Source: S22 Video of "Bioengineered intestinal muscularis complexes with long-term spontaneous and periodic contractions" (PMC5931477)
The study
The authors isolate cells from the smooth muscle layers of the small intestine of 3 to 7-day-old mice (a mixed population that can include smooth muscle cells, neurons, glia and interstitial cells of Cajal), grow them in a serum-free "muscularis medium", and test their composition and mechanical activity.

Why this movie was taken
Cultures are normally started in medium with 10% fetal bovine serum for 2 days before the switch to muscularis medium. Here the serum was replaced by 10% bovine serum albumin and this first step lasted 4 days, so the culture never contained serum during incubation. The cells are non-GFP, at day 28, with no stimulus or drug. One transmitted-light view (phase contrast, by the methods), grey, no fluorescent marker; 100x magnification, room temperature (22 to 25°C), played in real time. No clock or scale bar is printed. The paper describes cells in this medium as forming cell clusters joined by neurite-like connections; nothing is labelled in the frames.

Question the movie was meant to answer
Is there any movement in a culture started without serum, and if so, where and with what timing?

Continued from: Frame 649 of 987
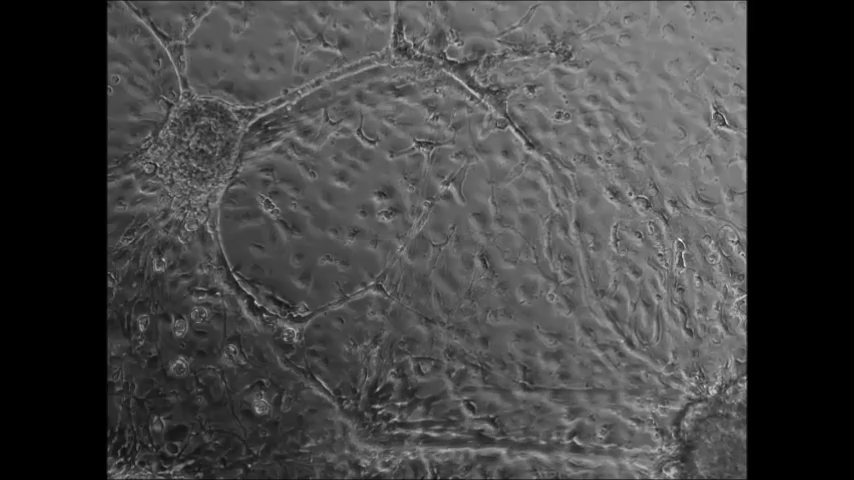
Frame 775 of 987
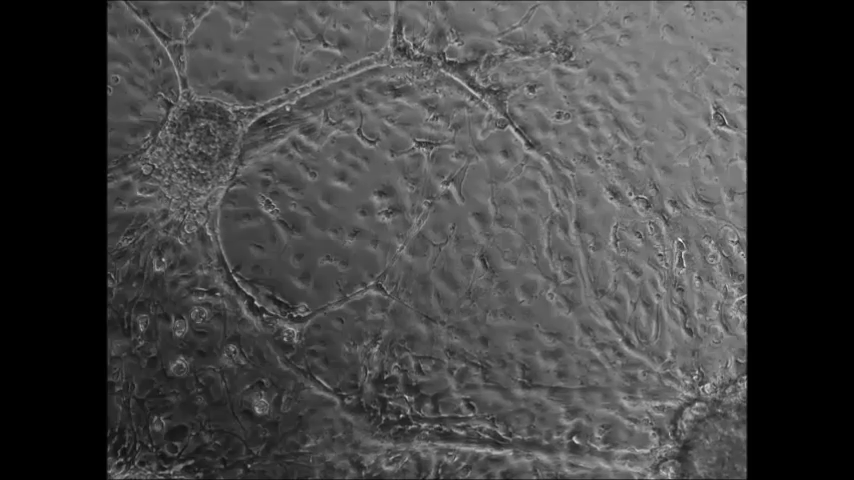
The fan end finishes its contraction and then stays at rest while the branching node beats again, as expected if the fan answers only every second node beat. The web first gathers into a dense convergence, drawing the margin of the second aggregate toward it. It then opens, already loosening about a third of the way through and mostly slack by halfway, and its strands turn wavy.

Around the middle, both aggregates contract together: the dense cluster draws in the inner strands and keeps the arch bowed, and the second aggregate pulls the slackening parallel strands toward it. The node then begins its eighth shortening: it gathers, compacts into a granular patch and straightens the cord and its continuation. This onset comes about 115 frames after the last, its longest interval so far, so even the steadiest site varies. By the end the node has largely released.

The fan, slack for only a few tens of frames before this beat, does not follow, even beyond its previous lags. Its cells may still be refractory, with calcium stores or channels not recovered. A separate, slower fan pacemaker remains possible; a fan contraction near the next node beat would fit either.

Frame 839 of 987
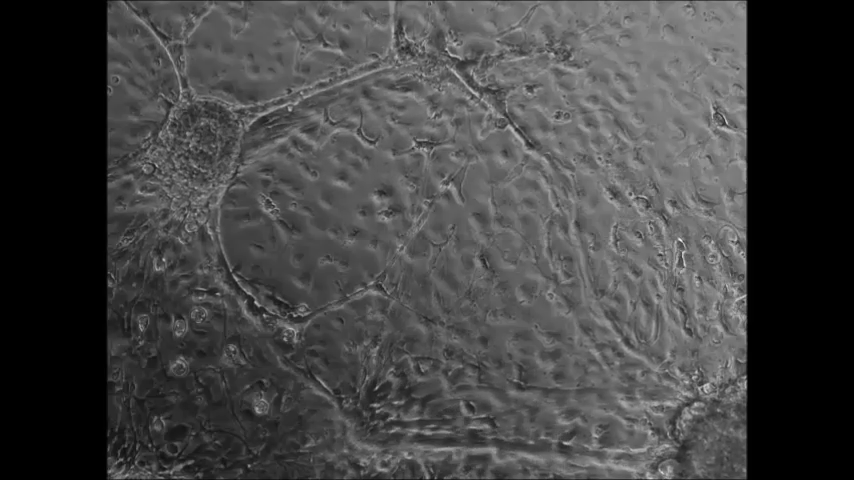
The branching node and then the fan contract again after a shared rest. While they rest, the two aggregates do not: the second aggregate pulls the slack strands toward it near the start, and the dense cluster then compacts, drawing the inner strands and the node toward itself so that the arch bows further. As the cluster reaches its limit, a little past the middle, the node starts its ninth shortening, again about 100 frames after the last. It compacts into a granular patch, and the cord and its continuation are clearly straightening by three quarters of the way through.

The fan web stays loose while this begins, then gathers in the final ten or so frames, pulling its strands straight and away from the second aggregate. Its onset trails the node by roughly 15 frames, less than in its previous contraction, and comes roughly 190 frames after that one. The fan has again contracted near every second node beat.

This repetition fits 2:1 following, probably by fan cells that recover too slowly to answer each excitation. However, the changing lag suggests weak coupling at most, and an independent slower pacemaker is still possible. Flat cells between the sites hardly move, so mechanical triggering through the carpet remains unlikely.

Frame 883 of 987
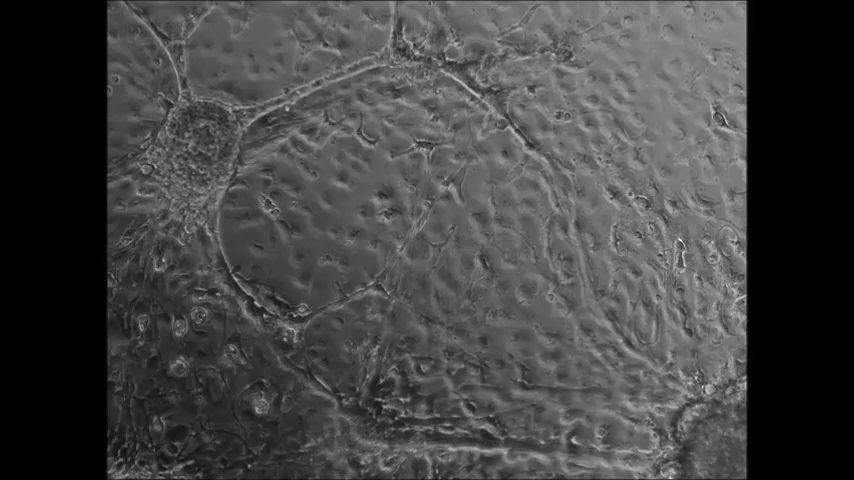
The branching node and fan complete this shared beat and relax in the order they shortened, node first, then fan. The arched cord stays straight through roughly the first quarter, then bows on both sides by about halfway as the node loses its compact, granular look. The dense cluster is quiet, so this release is the node's own. The fan is still tightening meanwhile, drawing its strands farther from the second aggregate until close to the midpoint. Its convergence then opens. The strands go back quickly toward the second aggregate, because that aggregate draws inward just as the fan lets go, so recoil and an active pull probably act together.

The fan's release trails the node's by some 15 frames, close to its lag in starting. Both sites therefore probably hold tension for a similar time, as expected of smooth muscle with similar calcium clearance and myosin dephosphorylation. The fan staying tight after the node slackens again shows that it generates its own force. The matched lag fits delayed activation through weak coupling, but an independent pacemaker would look the same in one cycle. If 2:1 following holds, the fan should stay slack at the next node beat.

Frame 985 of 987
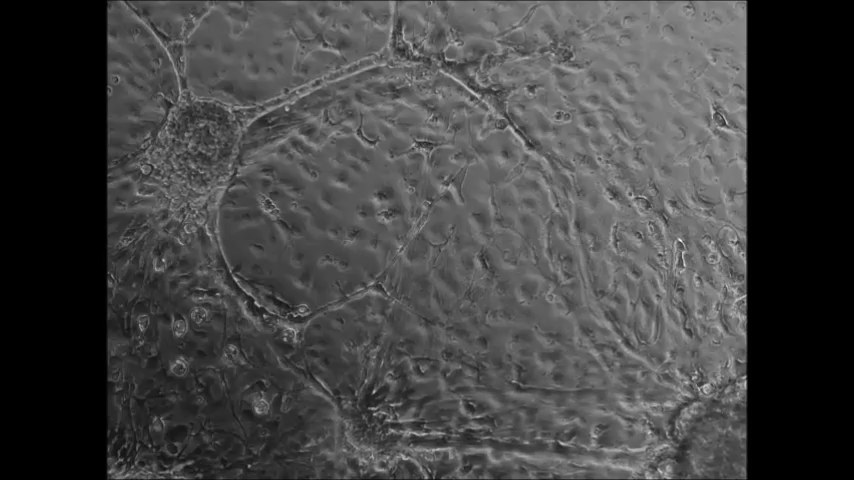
The fan end contracts again far sooner than 2:1 following predicts, which weakens that reading. The dense cluster compacts near the start, and the branching node makes its tenth shortening just after, roughly 90 frames after its last onset: the cord straightens by about a third of the way through. The fan stays slack throughout. As the node relaxes, the second aggregate pulls the parallel strands toward itself; only then does the web gather, drawing them taut the other way, where they remain at the end.

The fan's onset comes about 45 frames behind the node and roughly 120 after its own last; earlier intervals ran from about 85 to 240. An irregular pacemaker of its own, or unreliable conduction from elsewhere, now fits it better than fixed block.

So a culture incubated without serum moves spontaneously at four local sites: a regular node, two aggregates that beat somewhat faster, and an irregular fan. The cords and parallel strands are drawn back and forth between them. Smooth muscle probably supplies the force; whether interstitial cells of Cajal, neurons or the muscle itself set the pace remains unresolved.

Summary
Intestinal muscle-layer cells kept for 28 days without serum formed a network of dense clusters, cords, strands and flat cells that contracted spontaneously at four places. The branching node gathered ten times, starting about every 100 frames (92 to 117), each time pulling the arched cord and its continuation straight. The dense cluster compacted twelve times, about every 80 frames. The second aggregate drew its strands inward thirteen times, about every 78 frames. The fan at the far end of the parallel strands contracted seven times, near frames 3, 97, 181, 421, 633, 825 and 947, with none between.

The cords and strands are mostly pulled: the cord lengthens slightly as the node contracts, and the parallel bundle is drawn alternately toward fan and aggregate. Flat cells stayed nearly still. Fast shortening, a hold and slower release suggest calcium-driven actomyosin in smooth muscle. Interstitial cells of Cajal, the muscle itself or neurons could pace it. At 30 frames per second, which the lengths of the paper's other real-time movies suggest, the node beat about 18 times a minute and the aggregates about 23.

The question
Yes: a culture started without serum moves, without stimulus. The movie answers this clearly for this field. Movement is at the node, dense cluster, fan and second aggregate. Frame 431 shows the node short and the fan gathering; frame 205 the fan tight with the arch still bowed; frame 489 the cluster reeling in the strands beside it; frame 345 the second aggregate pulling with the fan slack; frame 1 shows node and fan slack.

Timing: the node and second aggregate are the most regular, the cluster less so and the fan irregular. No site keeps a fixed delay to another. Without a clock, rates per minute are estimates. One field, with no serum-started comparison, cannot show whether brief serum changes rate, strength or frequency, nor which cells move.

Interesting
1. Four sites in one field keep separate rhythms. Contractions of one fall at scattered phases of the others' cycles, so I am fairly confident that no single pacemaker drives them beat for beat; weak coupling could still exist. Calcium imaging of all sites, with gap-junction block or a cut between them, would test it; Ano1 block or tetrodotoxin would test pacing by interstitial cells of Cajal or neurons.

2. The fan changed behaviour. It started with the node in the first two beats, led it by about 20 frames in the third, skipped the fourth, sixth and eighth node beats, and trailed the others by 14 to 45 frames. This could be an unstable local pacemaker or unreliable conduction. I am confident of the order, not of its cause. A longer recording would show whether it returns to a regular pace.

3. The neurite-like cord bows and straightens as node and cluster pull on it from opposite ends, so its movement need not mean that it contracts. I am fairly confident that the main force arises at its ends. Laser-cutting the cord, and staining cord, node and cluster for smooth muscle actin and neuronal tubulin, would tell.

